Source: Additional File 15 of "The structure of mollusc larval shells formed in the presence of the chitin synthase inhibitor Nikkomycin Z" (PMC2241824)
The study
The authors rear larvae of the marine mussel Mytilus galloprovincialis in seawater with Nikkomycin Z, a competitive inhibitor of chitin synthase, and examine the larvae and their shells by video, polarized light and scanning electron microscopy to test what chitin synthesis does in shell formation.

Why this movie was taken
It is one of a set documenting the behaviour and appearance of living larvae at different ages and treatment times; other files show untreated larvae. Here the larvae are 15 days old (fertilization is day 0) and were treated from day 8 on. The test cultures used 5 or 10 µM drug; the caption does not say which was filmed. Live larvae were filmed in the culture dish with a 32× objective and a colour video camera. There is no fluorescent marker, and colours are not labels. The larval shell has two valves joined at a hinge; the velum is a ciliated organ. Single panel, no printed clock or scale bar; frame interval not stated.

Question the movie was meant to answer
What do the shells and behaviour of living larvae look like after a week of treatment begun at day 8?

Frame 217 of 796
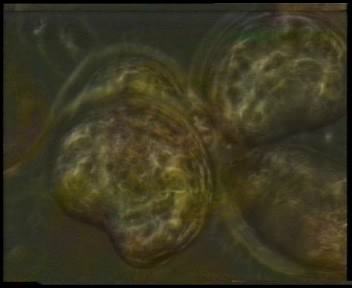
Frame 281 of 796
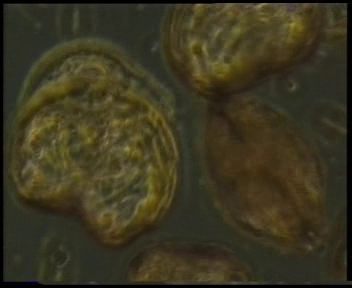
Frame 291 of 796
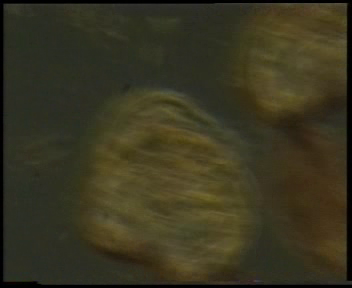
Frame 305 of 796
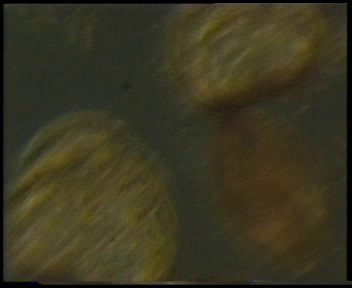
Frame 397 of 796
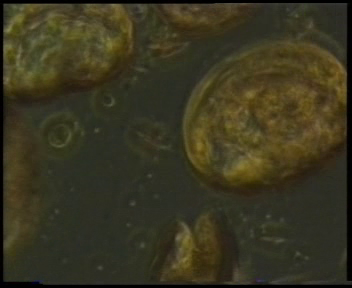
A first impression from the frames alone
Hinge-side inward bending recurs in several larvae with graded depth and otherwise smooth free margins. Seen: deep notches at 227-281, 589, 658 and 785-795, a shallow one at 318-341, a sharp small one at 589, and a nearly straight hinge in the rounded larva at 454-475. The notch returns on every loop of the circling larva, so it is real relief, although its apparent depth changes with tilt. Known: the first shell, with its straight hinge, forms well before day 8, so the drug could not have acted on its initial patterning. Inference: either the existing hinge yielded later, which would mean it needs continued chitin supply or remodelling to hold its shape, or these were pre-existing defects. Late bending of a finished hinge would be the more surprising result.

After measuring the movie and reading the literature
Notched hinges in drug-treated mussel larvae, already published
Four 15-day mussel larvae or shells, from a culture given a chitin-blocking drug from day 8, have clearly inward-bent hinges, but the movie's own caption already reports this, and the film cannot show whether the bends arose before or after the drug was added.

Whether the drug bent these hinges is untested: no larva is followed from day 8, and there is no untreated day-15 movie. What can be said is that the notches are real and already published.

A mussel larva's early shell is normally D-shaped with a straight hinge. In this clip of 15-day larvae given the chitin synthase inhibitor Nikkomycin Z from day 8, 4 of 7 measurable larvae or shells have a clear inward bend. Depth over hinge chord is 0.19-0.21 in the first, 0.14 in a small larva, 0.10-0.16 in the circling larva and about 0.24 in a pale, partly cropped one that may be a dead shell. The other three score 0.01-0.07. The circling larva's notch is seen again on its turns, so it is relief, though tilt changes its depth.

Six untreated day-8 larvae and three day-2 frames score 0.00-0.05, including one day-8 larva with a weak visible indentation. The one larva measured in S14, also treated from day 8, scores 0.12. This difference supports a drug effect, but selection of slow animals for filming could produce it too.

Size gives mixed evidence on timing. The small larva measures 120-125 px, below all untreated day-2 measurements (142-163), so it was probably stunted before treatment unless tilted. The circling larva reaches 149 px over its turns, just under the day-8 controls (152-167) but within the day-2 range. The two deepest notches are in full-size shells (163-173 px), which speaks against stunting as a general cause. The paper's table shows no clear rise in malformation at day 15 (28% control, 34-38% treated, deviations over 30%), although survival falls from 65% to 35%; the low-magnification score would miss fine defects.

In the same species, low pH makes a concave hinge by indenting the chitinous matrix at about 35 hours (PMC6304040), so an early origin is plausible. Disturbed late hinge growth is almost as likely. Yielding of a finished hinge has only indirect support: brittle and perforated shells in Figure 12.

The finding is not new. This movie's caption says the previously straight hinge 'appears now curved' and that the drug 'interferes with the remodelling of the hinge region'; Figure 5c shows a notched 12-day larva after four days of drug. This check adds only rough depths, sizes and a caution that the film does not establish that inference. Following individuals from day 8 with untreated siblings would.

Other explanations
1. Drug-disturbed hinge growth or remodelling after day 8 (the authors' view), about 0.38. For: notches in both movies treated from day 8; deepest notches in full-size shells; abnormal hinge teeth after treatment from day 12 (Fig 9g); survival at day 15 is lower with drug (35% against 65%), so the drug acts at this age. Against: no tracked animal, no untreated day-15 film, the small larva's size, no increase in scored malformation. Growth of the two ends beside a stalled centre could make a notch without bending.
2. Yielding or partial dissolution of a finished hinge, about 0.12. For: brittle flakes and holes in treated shells, including one treated from day 8 (Fig 12b). Against: no crack or fold is resolvable here and margins look mostly smooth.
3. Viewing angle or focus alone, about 0.05. For: the circling larva's ratio moves from 0.16 to 0.10 and its length from 123 to 149. Against: the notch is seen again on successive turns.
4. Dead shell remnants changed after death, about 0.03 overall. Possible for the pale shell, not for the moving larva.
Survivor and filming selection may add to any of these: S14's caption says less affected larvae swam out of focus.

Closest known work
PMC2241824 (source; opened): same movie, same phenotype, same remodelling interpretation; no depth measurement or tracking.
PMC6304040 (opened, passages): nearest independent result. M. galloprovincialis D-veligers with concave 'abnormal hinge' under low pH; matrix indentation at 35 h correlates with hinge abnormality at 68 h (adjusted R2 0.84), with or without mineral. Same species and shape; different stressor and early timing.
PMC5396886 (abstract only): irregular hinges in Laternula D-larvae at low pH. PMC6705186 (abstract only): oyster chitin synthase and chitinase under acidification.
What is left as new: only rough depths and sizes, and the caution that they do not settle timing.

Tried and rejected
Automatic segmentation with convexity defects: merged neighbours and velum, false defects on straight controls; discarded. 'Both dark notched shells are smaller than day-2 larvae', a claim in my first draft: re-measuring the circling larva over its turns gave up to 149 px, inside the day-2 range, so the claim now holds for 1 of 4 only. S8 as control: umbo and 20x objective hide the hinge. Tilt alone: rejected for the circling larva, not tested for the still ones. Five literature searches: no returned title or abstract described late bending of a finished larval hinge.

